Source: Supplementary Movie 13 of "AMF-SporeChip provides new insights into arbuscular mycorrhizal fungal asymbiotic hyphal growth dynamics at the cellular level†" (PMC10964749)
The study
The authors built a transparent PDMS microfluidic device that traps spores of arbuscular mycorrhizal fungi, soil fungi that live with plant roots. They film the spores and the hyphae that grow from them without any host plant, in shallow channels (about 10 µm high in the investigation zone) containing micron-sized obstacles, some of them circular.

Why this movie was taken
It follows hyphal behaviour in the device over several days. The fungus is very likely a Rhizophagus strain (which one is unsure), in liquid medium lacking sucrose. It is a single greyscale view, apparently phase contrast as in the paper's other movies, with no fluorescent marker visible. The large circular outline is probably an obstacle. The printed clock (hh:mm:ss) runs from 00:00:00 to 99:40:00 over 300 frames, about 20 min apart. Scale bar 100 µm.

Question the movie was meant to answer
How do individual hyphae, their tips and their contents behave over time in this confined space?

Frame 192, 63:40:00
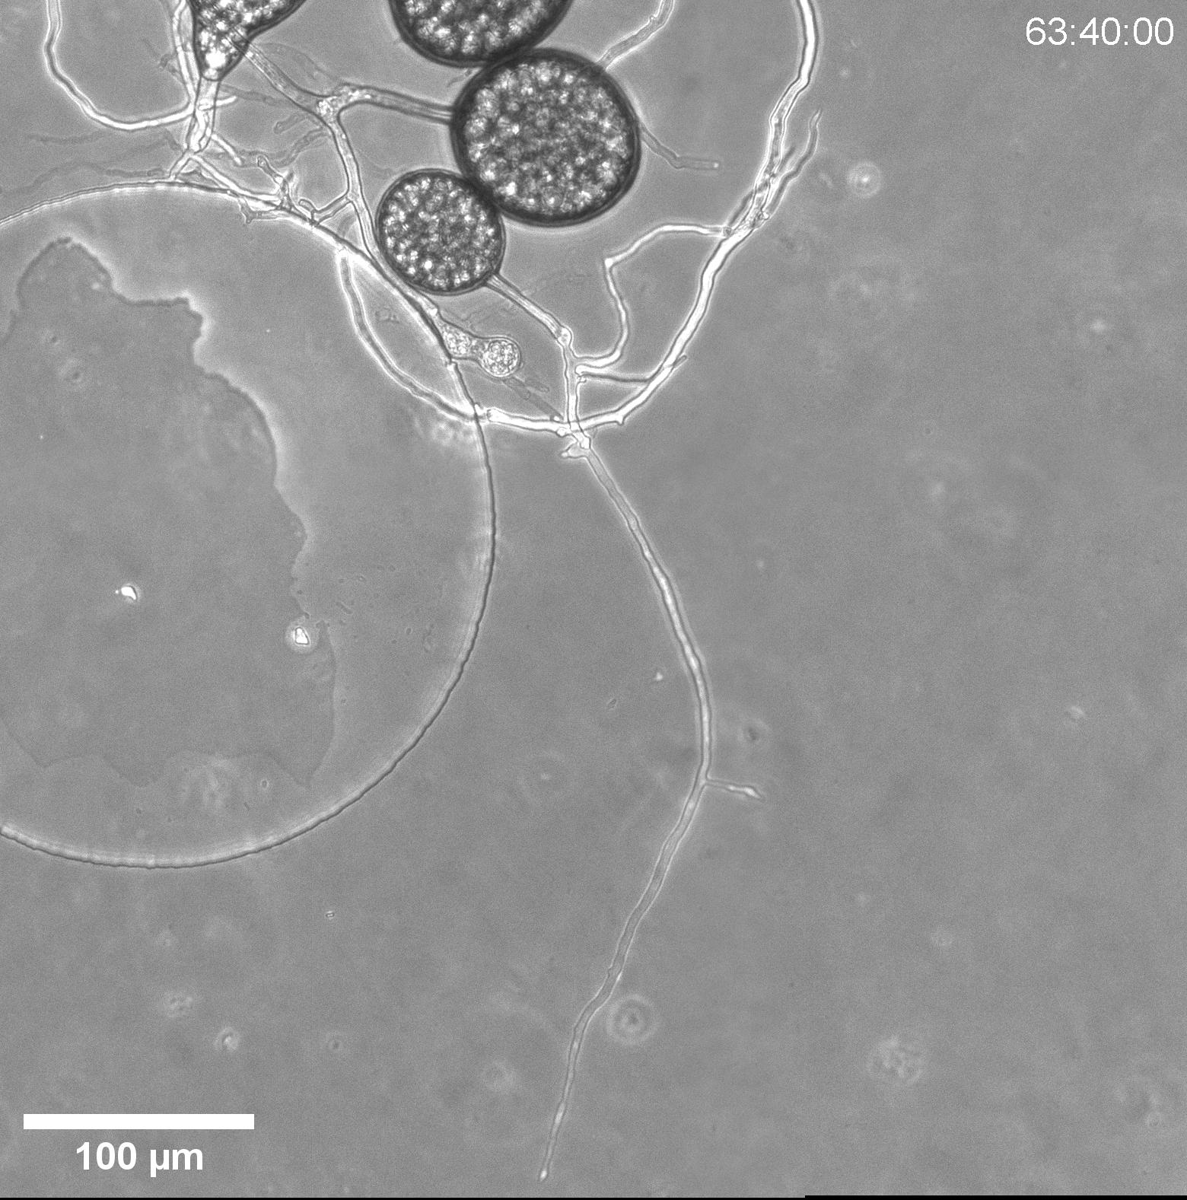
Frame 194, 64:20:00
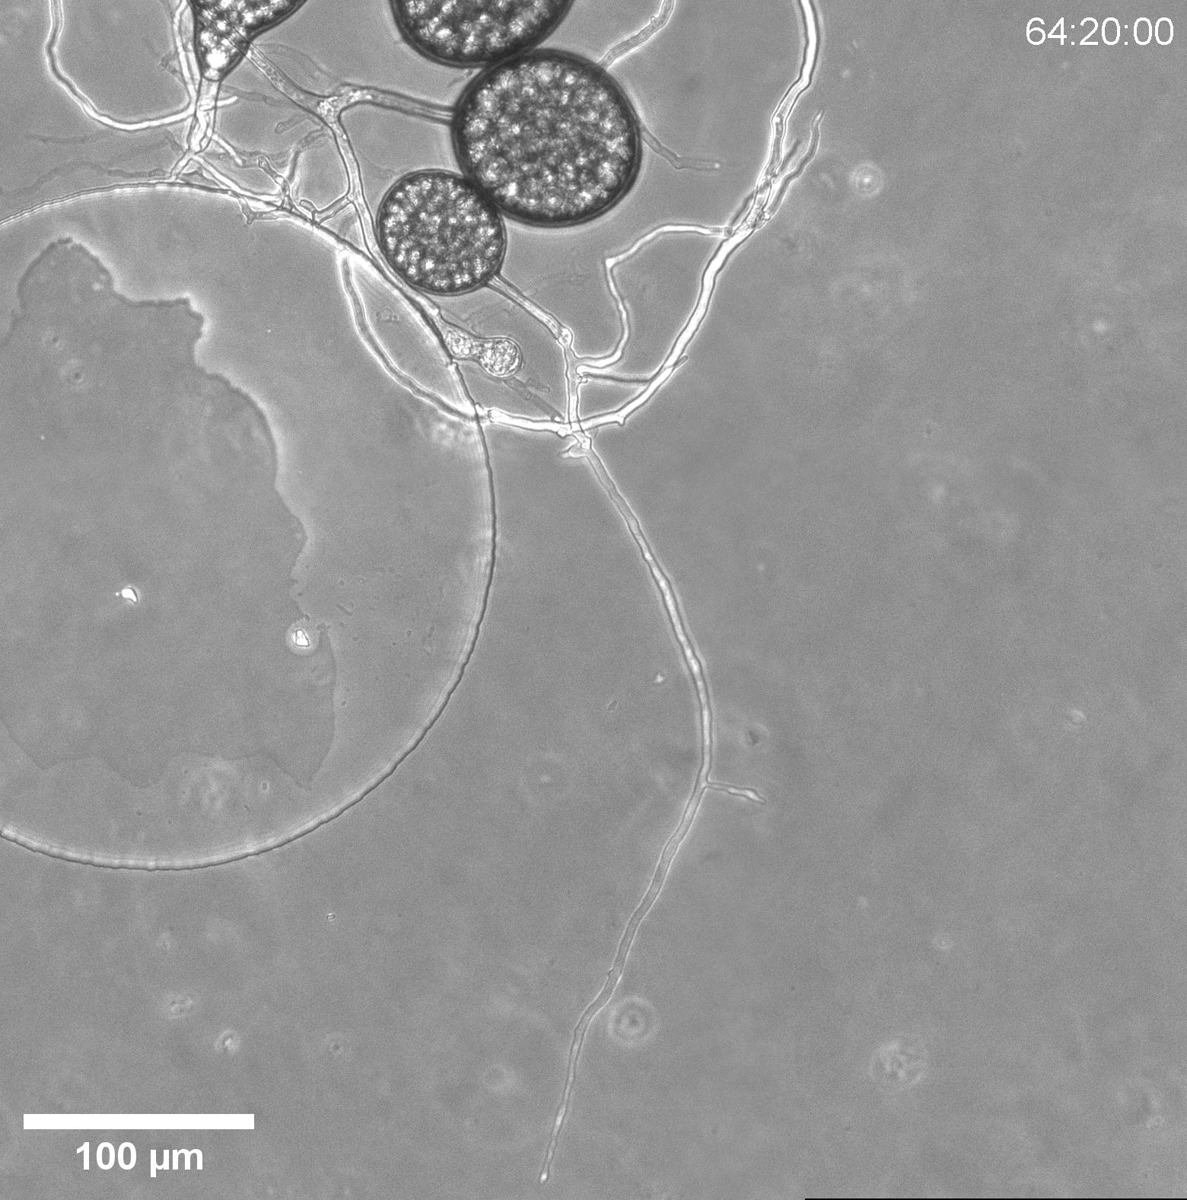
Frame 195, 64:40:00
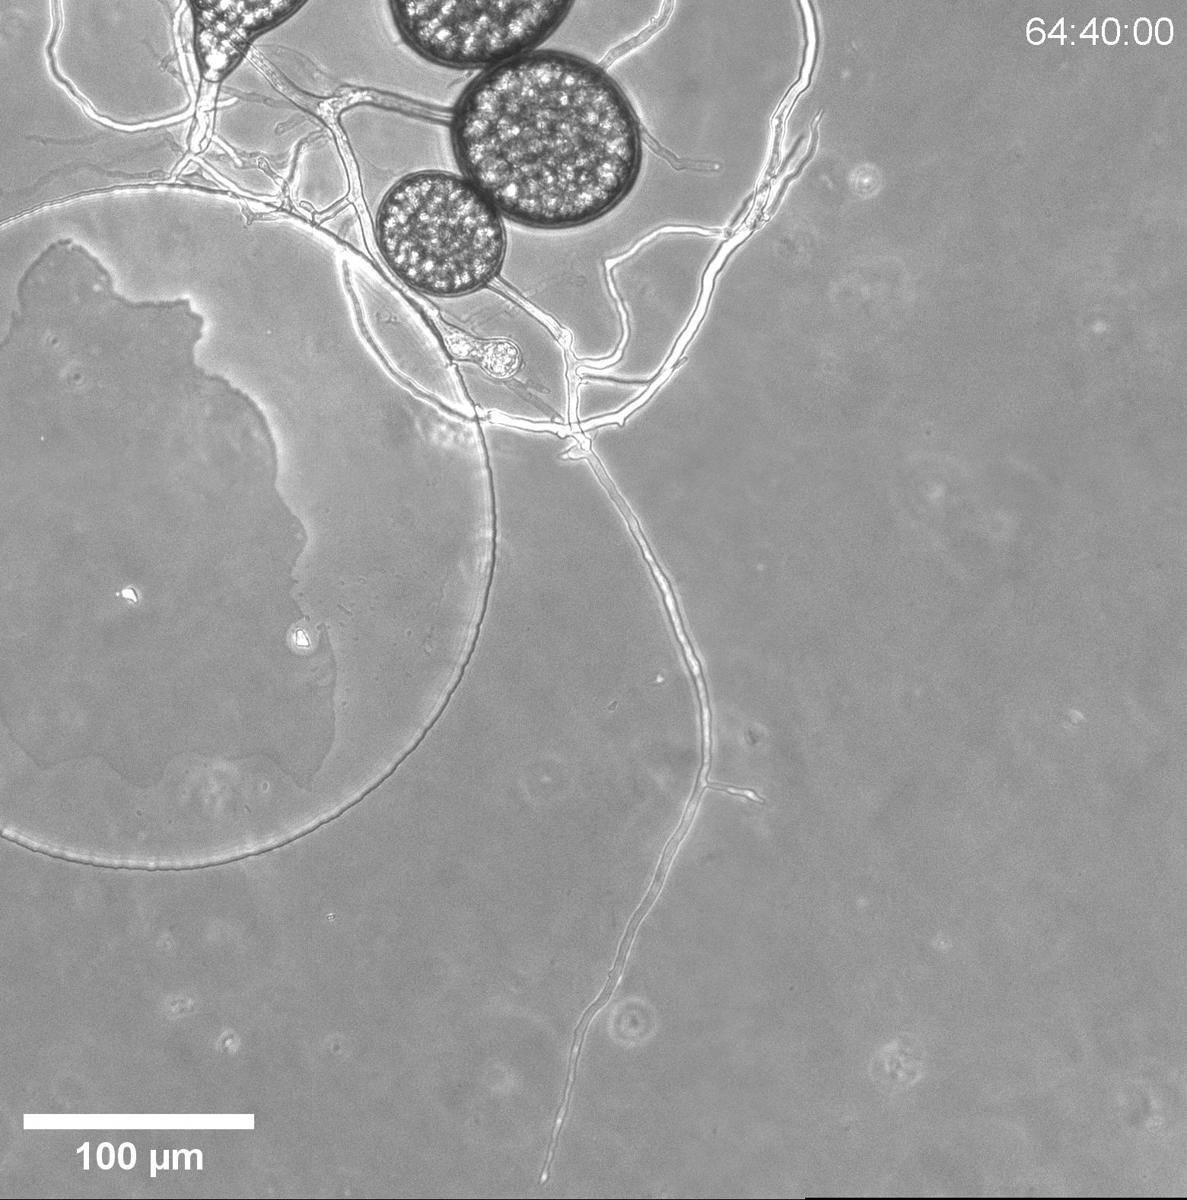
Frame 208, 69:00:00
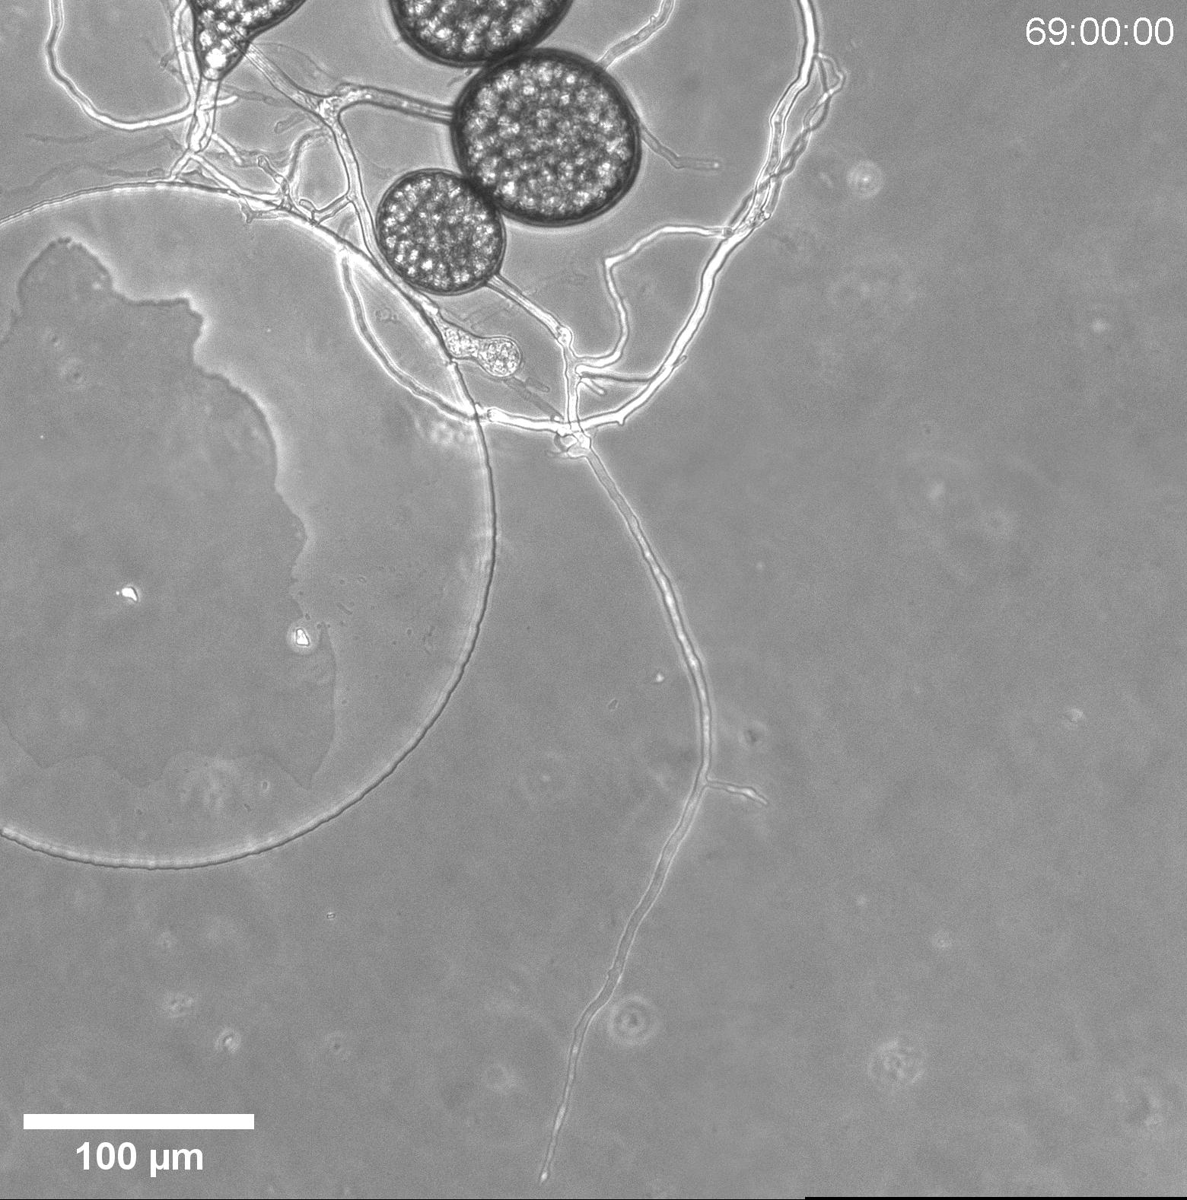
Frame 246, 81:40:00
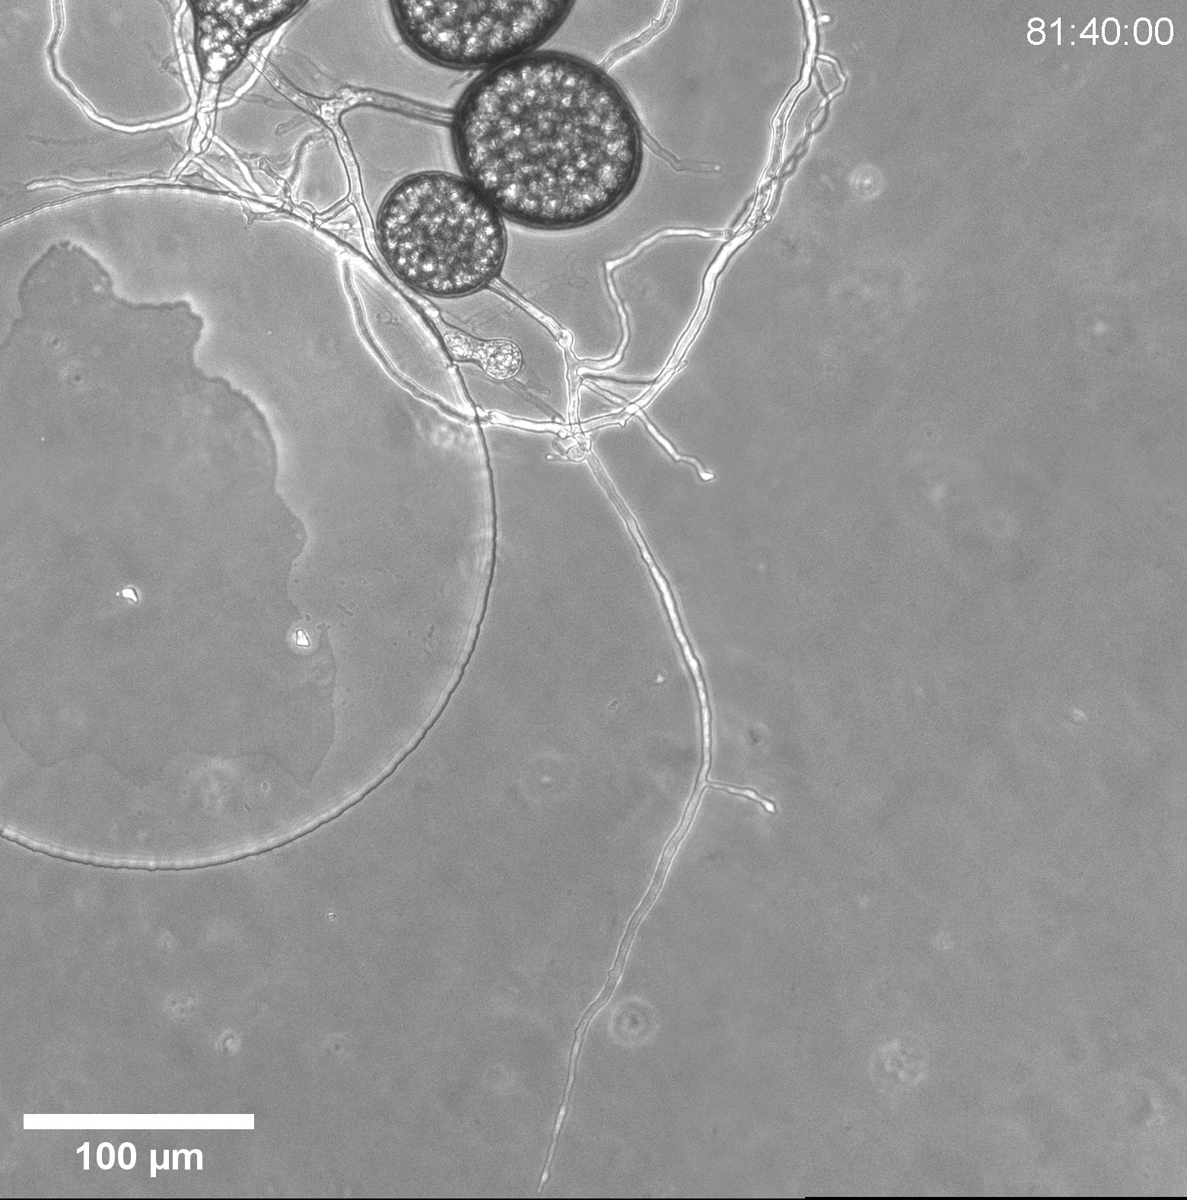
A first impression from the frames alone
A compact knot of short branches and encircling loops forms at a hypha-hypha crossing, with no host root. Seen: small knobs appear at the crossing by about frames 171-188, stay short, become crowded, and are later joined by a loop that curls around them (frames 271-300). Most of the available channel stays unused. Established: dense short branching in these fungi is usually discussed in relation to roots, branched absorbing structures or spore clusters, and wound healing and fusion also produce local branching. Inference: contact, or the earlier bending at this spot, may have created a lasting branching site. A fusion node, wound response, coiling of one mycelium on another and an early sporulation or absorbing structure all remain possible.

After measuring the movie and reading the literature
Branch knot forms near one hyphal crossing
In one movie of a root fungus grown without a plant, a tiny tangle of stubby side branches grows just beyond a spot where two threads cross; the same strain also makes tangles away from crossings, so whether the crossing caused it cannot be told.

The decisive test, branch density at crossings against uncrossed hyphae over many chips, could not be run, and the few contacts that can be counted split evenly. So the structure is confirmed and its cause is not.

One knot was seen in one movie. In registered frames a germ tube of an arbuscular mycorrhizal fungus carries a crowded group of stubs just beyond its crossing with a thicker hypha. Textured area rises from 97-115 to 188-213 µm² between frames 110-170 and 212-260, and the left stubs grow about 11 µm and stall. Two uncrossed germ-tube boxes show no comparable rise.

The timing needs correcting. A wall knob is present by frame 66, before the thick hypha arrives at frame 95, although the germ tube had by then grown over an old empty hypha tip. A right-hand branch appears at 142-145 and left stubs from 172. The loops arrive later from elsewhere and are partly out of focus, so they encircle the knot only in projection.

Did the crossing cause it? Of four live contacts examined by eye in this field, two stay bare, one is the knot and one at the upper right also gains small knobs and entwined hyphae. A second cluster on the same germ tube began before a hypha passed there, but became crowded afterwards. In Movie 2, same strain, one germination tip followed closely makes a rosette of short branches with no crossing, though those branches later grew long. One Movie 2 crossing had a knob before the crossing and more branches after it. Knots therefore do not need crossings, but contact may still add to them. The paper describes this strain as curly and prone to branch again near germination (Fig. 2b) and uses this movie only for growth arrest.

As the left stubs emerge, the lumen beyond the knot dims from about 54 to 25-30 grey levels while the tube above stays at 53-61. Retraction and regrowth would resemble healing in cut R. irregularis, where many branched tips pass through a septum. Against this, the next segment also dims, distal segments jump back together near frame 217, and the pale stretch partly recovers. No septum or leak is certain.

Fusion cannot be judged from one plane. No spore-like body swells, unlike in another movie. I favour ordinary host-free branching of this strain at about even odds. What remains new is a single knot of stalled stubs at a crossing, not found in print in the searches made.

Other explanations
1) Contact-triggered branching or a fusion node, about 22%. For: bulge at contact, a second contact with knobs, an earlier contact before the first knob. Against: 2 of 4 contacts bare; thick hypha continued growing; content transfer not shown and fusion not decidable in one projection. 2) Wound-type or retraction-type regrowth, about 20%. For: the lumen just beyond the knot falls from about 54 to 25-30 grey levels above background between frames 162 and 192 as left stubs emerge, while the germ tube above (53-61) and thick hypha (104-114) hold nearly steady. Against: the next segment also falls (about 99 to 80) and distal segments dim and jump back together near 217, suggesting a focus or shared component; the pale stretch partly recovers by 222-246; the larger fall near frame 110 coincides with displacement and a restart of the trace, so it cannot be used; no leak and no certain septum. 3) Early sporulation or absorbing structure, about 5%: no round body grows, unlike the spore in s004, and no fine tree; not tested by stain. 4) Drift, focus or overlap artefact, about 3% for the stubs; projection likely explains much of the apparent encircling.

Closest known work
Nearest opened: PMC10964749 (source): same strain and device, host-free branch tufts at germination sites (text, Fig. 2b, Movie 2). Left as new: one knot of stalled stubs beside a crossing, cause unknown. PMC7989550 (opened, passages): cut R. irregularis MUCL 41833 hyphae form a septum and then many disorganised, branched tips grow through it; similar local regrowth, but deliberate cutting, another strain and root-associated mycelium. PMC12712441 (opened, passages; review): branched absorbing structures in extraradical mycelium and near spores, coiled germ tubes in some taxa; no knot at a crossing in passages read. Not opened, search opening only: PMC9938072 (anastomosis within and between networks) and PMC8876493 (asymbiotic ramification with root extracts in another genus).

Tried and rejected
Drift and duplicate frames: cannot produce the stubs. Whole-hypha dimming: rejected as evidence of distal death because much of it changes together and jumps near frame 217. Loop as part of the knot: rejected, it arrives from elsewhere. Proximal lumen values before frame 114 discarded, because the sampling window had not caught the displaced hypha. Claim in my first draft that the knob preceded any contact: narrowed, since the germ tube had already crossed an old hypha tip. Claim that crossings here stay bare: narrowed to 2 of 4. Contacts counted by eye in one field; Movie 2 crossings were not counted, and one there had a knob before the crossing and further small branches after it. No statistics are possible.

